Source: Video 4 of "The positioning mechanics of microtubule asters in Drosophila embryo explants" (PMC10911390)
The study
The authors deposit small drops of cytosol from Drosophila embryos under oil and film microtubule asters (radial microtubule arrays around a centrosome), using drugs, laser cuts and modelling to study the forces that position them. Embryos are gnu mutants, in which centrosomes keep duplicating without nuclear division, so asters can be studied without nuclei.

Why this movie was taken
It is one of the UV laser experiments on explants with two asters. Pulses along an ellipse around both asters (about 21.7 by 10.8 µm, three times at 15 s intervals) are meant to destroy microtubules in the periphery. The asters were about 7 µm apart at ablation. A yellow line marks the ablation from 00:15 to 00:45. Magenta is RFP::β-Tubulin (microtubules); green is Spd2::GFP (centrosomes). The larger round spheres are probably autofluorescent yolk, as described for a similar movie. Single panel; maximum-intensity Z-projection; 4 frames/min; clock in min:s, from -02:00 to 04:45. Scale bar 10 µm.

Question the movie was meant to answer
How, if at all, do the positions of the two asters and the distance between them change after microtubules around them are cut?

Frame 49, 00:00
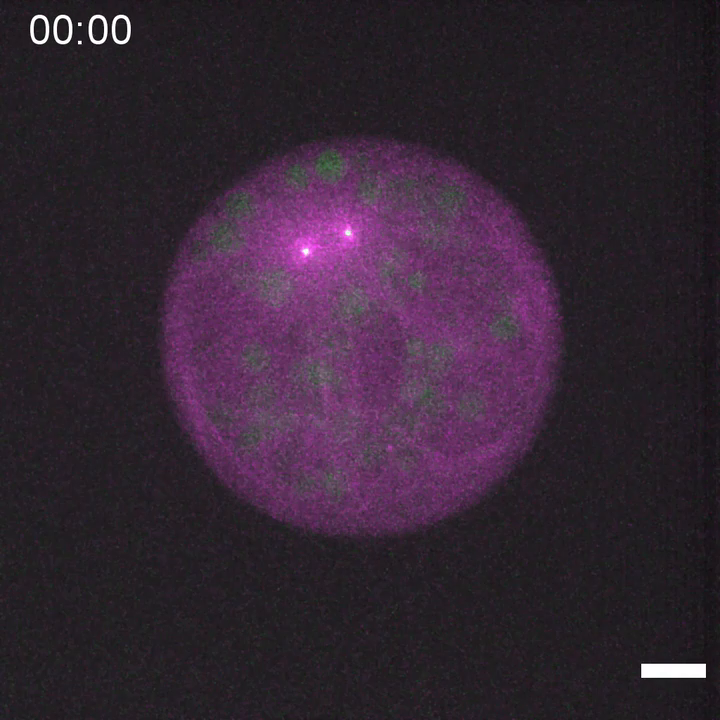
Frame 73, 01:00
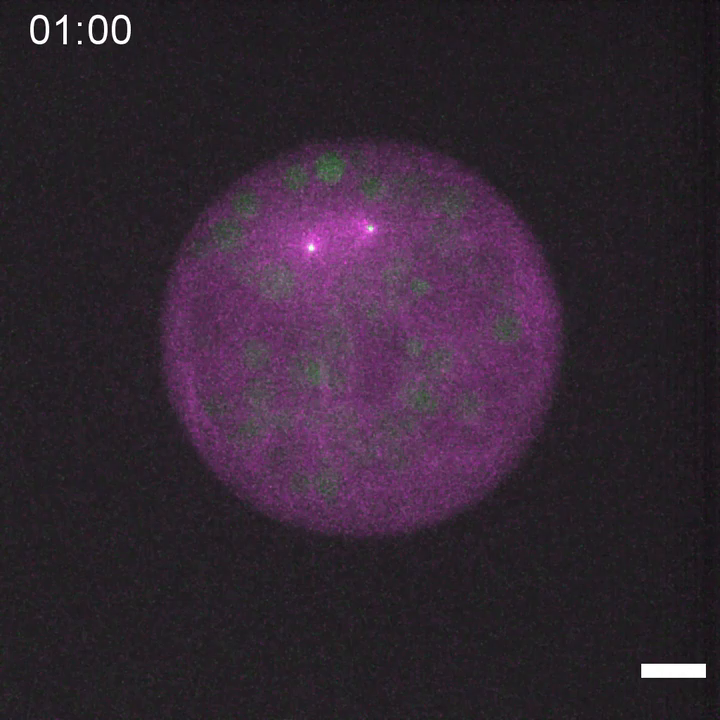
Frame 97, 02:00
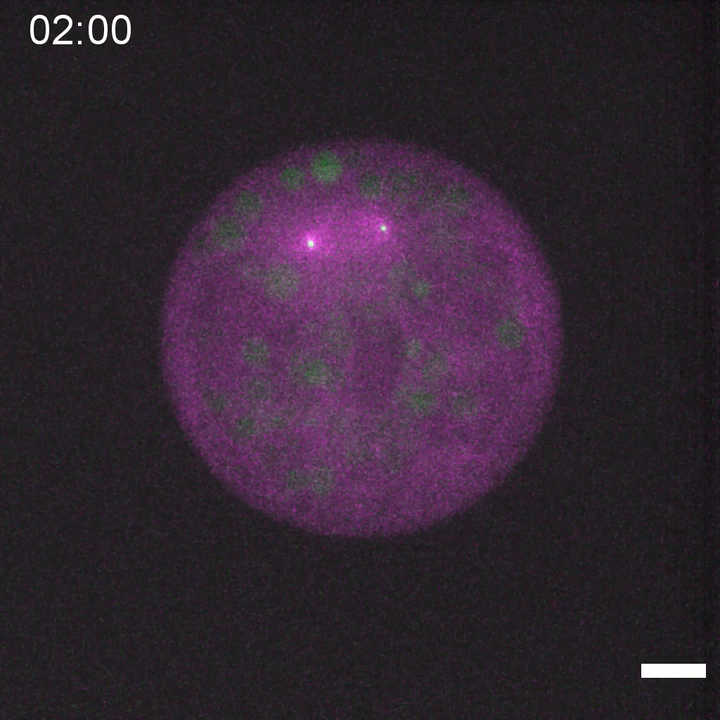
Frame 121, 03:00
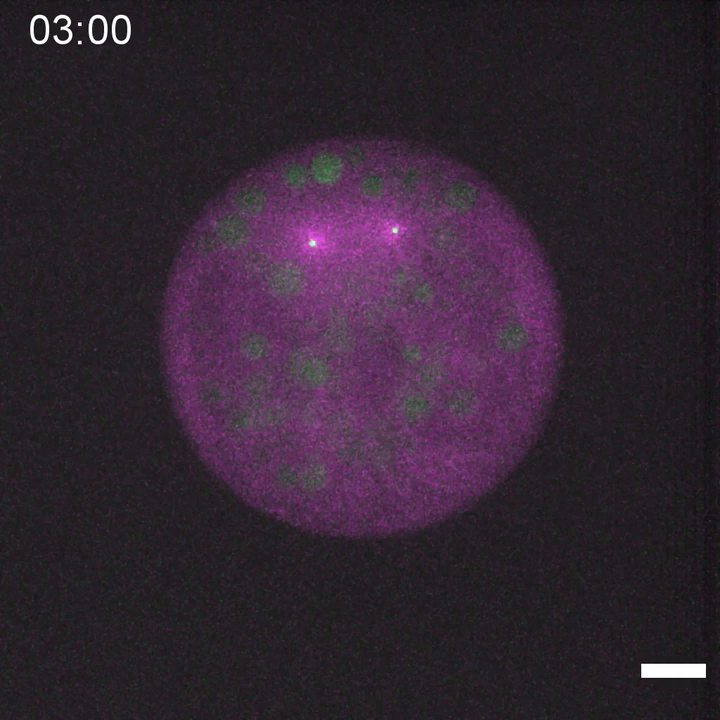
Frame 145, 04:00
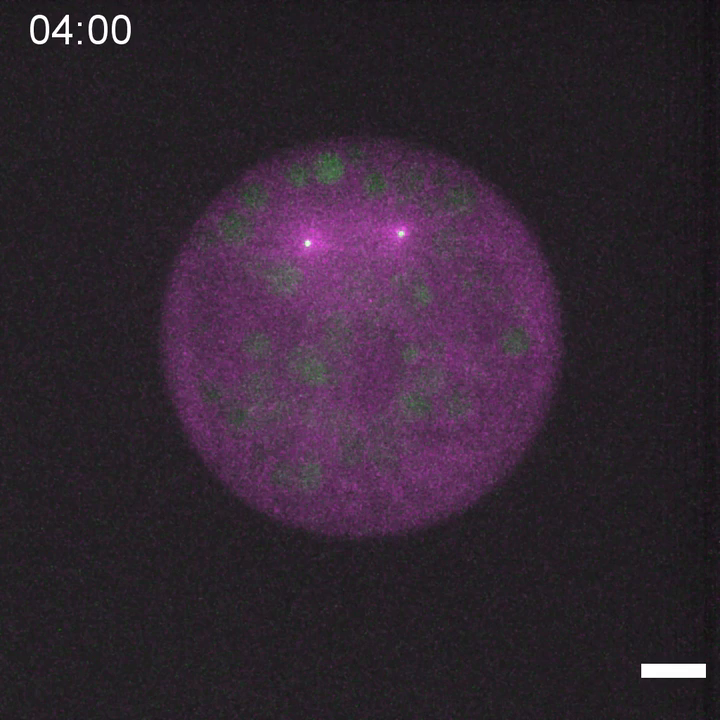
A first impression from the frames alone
Asters keep separating after their periphery is cut, and the separation regains speed at long range. Frames: centrosome spacing rises from about 7.2 µm at the cut to about 16.7 µm at 04:45. The rate is about 2.5 µm/min during cutting, falls nearly to zero around 02:00, and is again about 2.7 µm/min at the end. Known: outward pulling should weaken when outer microtubules are lost, while repulsion by antiparallel overlap should fade as overlap shrinks. Inference: neither simple form explains the whole curve. Early separation argues against dominant outer pulling, and late acceleration argues against fading overlap. The drive may change from inter-aster pushing to pushing plus renewed pulling as arrays regrow. The pair was already separating, so acceleration by the cut is not shown.

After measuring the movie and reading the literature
One cut aster pair separates in two bursts
In one droplet, two microtubule asters moved apart quickly after a laser cut around them, slowed for about a minute, and sped up again; the source paper already plots this curve, and its other two cuts do not show the same course.

Two asters already drifting apart were encircled by UV cuts. One pair, in one droplet, was examined; of the three peripheral cuts that the paper plots, only this one has the course described.

The observation stands in the green channel. Spacing grew from 7.2 to 16.7 µm between 0:00 and 4:45. Speed was 0.6 µm/min before the cut, 2.95 at 0:30-1:30, 0.8 at 1:45-2:30 and 2.4 after 3:30. Distance error is at most 0.09 µm, and 0 of 2000 steady-speed simulations at 0.1 µm noise fell so low, although 10% did at 0.2 µm. The red channel, three times noisier, does not confirm the timing: it gives 2.0 µm/min in that window and a trough later. The right aster does nearly all the moving.

Several needed tests are missing or go against a cut-specific cause. No second movie of a peripheral cut exists. In Fig. 4G, 0 of the 2 other type 1 traces slows and recovers in this way. Depth cannot be measured here. Without ablation, 0 of 3 separating pairs shows so deep a trough (ratios 0.65-0.91, against 0.30), but only one is unmanipulated, and none is matched in size.

What is unusual is the slowing, not the late speed: the uncut Video 1 pair moves at nearly 6 µm/min at the same spacing. The first reader inferred renewed pulling because repulsion should fade as the asters part. In the authors' law, short-range inhibition makes the aster-aster force alone strongest at 13-17 µm, so late rise needs no pulling. Against my reading, measured uncut speed usually peaks near half the final distance, perhaps 11 µm here, so the rise is late by that average. The reader is right that separation after the cut argues against dominant outer pulling, and that acceleration by the cut is unproved.

I give equal weight, about 40% each, to a transient effect of the cut and to irregularity of this pair. Regrowth as the cause of recovery is inference; the microtubule signal could not test it. The right aster also slows close to the cut line, which may be chance.

The source paper already holds the curve. One Fig. 4G trace agrees with my steps within 0.08 µm at eleven points, and the text reports slight acceleration in two of three cuts, without mention of the trough. Worm and fly papers describe related separation by pulling. What remains new is a description of one trace, so interest is low.

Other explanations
1. Irregularity of one pair, unrelated to the cut (about 40%, equal to the best reading). For: the other two type 1 traces fluctuate step by step, each touching about zero at another time (1:15 and 3:15), without this course. Against: 0 of 3 pairs without ablation has so deep a trough, but they are few and differ in size and treatment.
2. Obstacle or scar at the cut line (10%). For: the right centrosome slows at 0.93-1.02 of the ellipse radius. Against: no scar visible; n = 1 coincidence.
3. Movement in depth (5%). For: projection; right spot narrower near 2:00 (1.94 px). Against: my 2D steps match the paper's plotted trace; Methods define distance in 3D for dynamics, but do not say so for this panel.
4. Switch to pushing plus renewed pulling, the first reader's idea (5%). Against: in the authors' law the aster-aster force alone peaks at 13.4 µm (x0 = 15) or 16.6 µm (x0 = 25), so late rise needs no pulling. Central cuts reversed or strongly slowed separation in 3 of 3. For: nothing here isolates or excludes pulling. Also for the reader: measured uncut speed normally peaks near half of final distance, about 11 µm if the droplet ends near 0.71R = 22 µm, so a rise to 16.7 µm is later than the average curve.

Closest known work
PMC10911390 (source, opened): nearest. Same experiment and same curve, in Fig. 4G. What is left as new is only the description of the trough and late rise in 1 of 3 traces.
PMC10627822 (opened in passages): aster pairs in enucleated C. elegans embryos are spaced by dynein-dependent pulling; same geometry, opposite force; no peripheral cut in the passages read.
PMC3069073 (opened in passages): Drosophila prophase poles pulled apart by cortical dynein; has cortex and nucleus.
PMC9210305 (opened in passages): centrosome separation kinetics in Drosophila embryos; no cut.
PMC7759381 (not opened; search hit): aster movement in frog egg extract.
The six searches gave no other paper with this course after a peripheral cut.

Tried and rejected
Red-channel tracking: noisy, and did not show the slowing at the same time (2.04 µm/min at 1:45-2:30). Yolk shift as flow correction: upper window contaminated by the right centrosome. 2D simulation with the Methods constants: my version collapsed the pair to zero spacing, so it is invalid and unused. Video 3 opened, not tracked. Colchicine pair collapses, so it is no speed control. Video 2 has one scale bar for three panels, so its absolute rates are provisional. Regrowth test failed because ring signal mixes with aster movement and the drawn line.

